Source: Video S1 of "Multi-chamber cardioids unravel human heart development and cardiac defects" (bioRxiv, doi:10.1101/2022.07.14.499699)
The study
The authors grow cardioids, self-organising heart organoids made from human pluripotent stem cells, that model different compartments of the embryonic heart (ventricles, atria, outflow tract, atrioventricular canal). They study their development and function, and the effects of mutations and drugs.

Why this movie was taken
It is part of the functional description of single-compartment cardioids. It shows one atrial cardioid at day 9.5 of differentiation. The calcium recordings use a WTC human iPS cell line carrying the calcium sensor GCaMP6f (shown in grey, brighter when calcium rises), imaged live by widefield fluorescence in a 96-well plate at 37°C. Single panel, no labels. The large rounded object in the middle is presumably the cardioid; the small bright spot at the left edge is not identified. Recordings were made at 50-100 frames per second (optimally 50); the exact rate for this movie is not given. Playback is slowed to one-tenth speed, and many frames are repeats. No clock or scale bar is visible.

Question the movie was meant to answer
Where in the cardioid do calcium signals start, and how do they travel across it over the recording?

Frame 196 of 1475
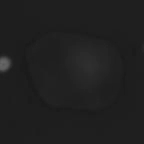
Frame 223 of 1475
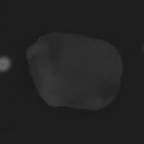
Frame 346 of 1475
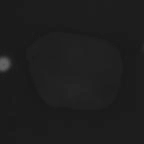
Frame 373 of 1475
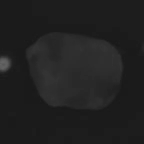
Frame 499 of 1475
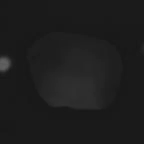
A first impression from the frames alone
Stable group-of-three rhythm: two beats from the lower middle, then one early beat from a second site. Seen: onsets near frames 102, 196, 346, 499, 595, 745, 898, 997, 1149, 1302 and 1396 repeat as short, long, long intervals (about 94-99, 150-152 and 153 frames). The short interval always ends in an off-centre beat (196, 595, 997, 1396), and the long ones always end in a lower-middle beat. The off-centre site recurs in nearly the same place, about every 399-402 frames. Established: this order resembles trigeminy with an ectopic focus. Inference: a small, single-compartment atrial tissue, with no drug or mutation mentioned for this recording, can hold two pacemaker sites in a fixed pattern. The background only asks where signals start, so two ordered sites are more than it predicts. The order of sites and intervals is firm for this one cardioid; the mechanism is not.

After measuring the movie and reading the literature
Two beat origins alternate in threes
In one lab-grown atrial heart tissue, seven of eleven beats start at the lower edge and four start early from a second spot, always after two lower-edge beats where the order can be checked; why this happens was not tested.

The mechanism cannot be tested from this movie: there is one atrial cardioid, three full cycles, no perturbation and no depth. The pattern can be tested, and it is there.

The cardioid fires eleven times. Seven beats start at the lower edge (A), four about 30 pixels away, right of and above centre (B). The order is A B A A B A A B A A B, with intervals near 95-98, 150-152 and 151-153 frames. Four of four short intervals, and none of six long ones, end in a B beat. Activation maps agree within a class and not between classes, and the lead between sites reverses in all four B beats; the raw frames show it. Saturation, repeats and looping do not explain it. In the fused cardioid of Video S3, ten of ten beats share one origin in the bright tissue, though looser masks make that estimate unusable.

After the early B wave, A fires 148.9-151.4 frames later in three of three cases, close to but always a little under the A-A interval of 152.0-153.0. The next A beat shifts with B, so there is no compensatory pause: B restarts the A clock nearly, not exactly. The reverse looks different. The B region lights up in A beats, yet B fires after the second A beat and not the first in three of three cycles. I infer that A waves do not fully reset B.

Whether B is a slow, partly shielded clock or a trigger needing two A beats is open. B-B spacing is steady (398.8, 401.2, 399.9), but fixed coupling would give this 17% of the time. One deep driver with two exits also remains possible. Early beats are 3-6% weaker at B, as a short recovery time might give. Frame rate is not stated; transient width suggests about 20 ms per frame, so intervals of about 1.9 and 3.0 s (inference).

The source paper states that origin varied between beats and made this movie to show it; it lists one excluded atrial cardioid with two origins. I found no order, intervals or reset there, and 'beat very regularly' does not fit this cardioid. Two competing atrial pacemakers are known in rat and human hearts, and locked rhythms of two clocks, trigeminy included, are modelled with human spheroid data. What remains is a neat spontaneous example in one organoid: a new case of a known kind. It needs more cardioids, minutes-long recordings and ablation of each site.

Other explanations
1. Coupled (triggered) extrasystole from B after every second A beat. For: coupling nearly fixed, 93.5-97.7 frames (4 of 4); not excluded, p = 0.17. Against: longer preceding A-A stretches tend to be followed by shorter coupling (r = -0.83, only n = 3), which leans to a clock. About 35%.
2. One deep driver with two exit routes. For: widefield has no depth, and B first appears as a diffuse interior disc. Against: needs an extra rule for an early beat with the other exit in 4 of 4. About 13%.
3. Micro-reentry or reflection. Against: about 95 frames is about three times the transient width of 30 frames, and no local diastolic event was detected; widefield calcium could miss a small circuit. About 6%.
4. Playback or splicing artefact. Against: checks. About 2%.
5. Random wandering of the pacemaker. Against: two discrete classes in fixed order. About 4%.

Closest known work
Source preprint 10.1101/2022.07.14.499699 (opened): same movie, reports varying origin, no pattern or intervals found.
PMC12900431 (opened, passages), nearest for the rhythm: phase-response curves of human iPSC cardiomyocyte spheroids and a modulated-parasystole model with 2:1 and 3:1 locking; trigeminy in patient ECGs. Same: two cardiac clocks giving two main beats then one ectopic. Differs: spheroids were paced optically, the trigeminy is clinical, and the ectopic beat is assumed not to reset the main clock, whereas here it seems to.
PMC7770336 (opened, passages), nearest for the sites: two competing right atrial pacemaker clusters in rat and human, mapped beat by beat. Same: two discrete sites, no gradual drift. Differs: adult node, preference set by rate and drugs; no repeating order in the passages read.
PMC12666964 (opening only, not opened): clinical parasystole definition.
PMC11035500 (opened): highlight of the published cardioid paper; nothing on shifting origin in returned passages.
Left as new: a spontaneous A-A-B sequence with its timing in one organoid.

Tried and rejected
Went against or failed to support my reading: fixed coupling was not rejected (p = 0.17); B-to-A intervals are 1-4 frames shorter than A-A in 3 of 3, so reset is not exact; early beats are slightly weaker at B in 4 of 4, correcting my first statement of no deficit; the S3 comparison depends on masking to bright tissue.
Null results: failed local events at B or A in diastole (B+133, +200, +267), none seen while all 11 beats show clearly, but a sub-resolution event could be missed; first and second A beats of a cycle have similar maps (r 0.91-1.00); looped movie, no; S4B trace is not this cardioid.
Speed not estimated: the wave crosses in about 2 frames.

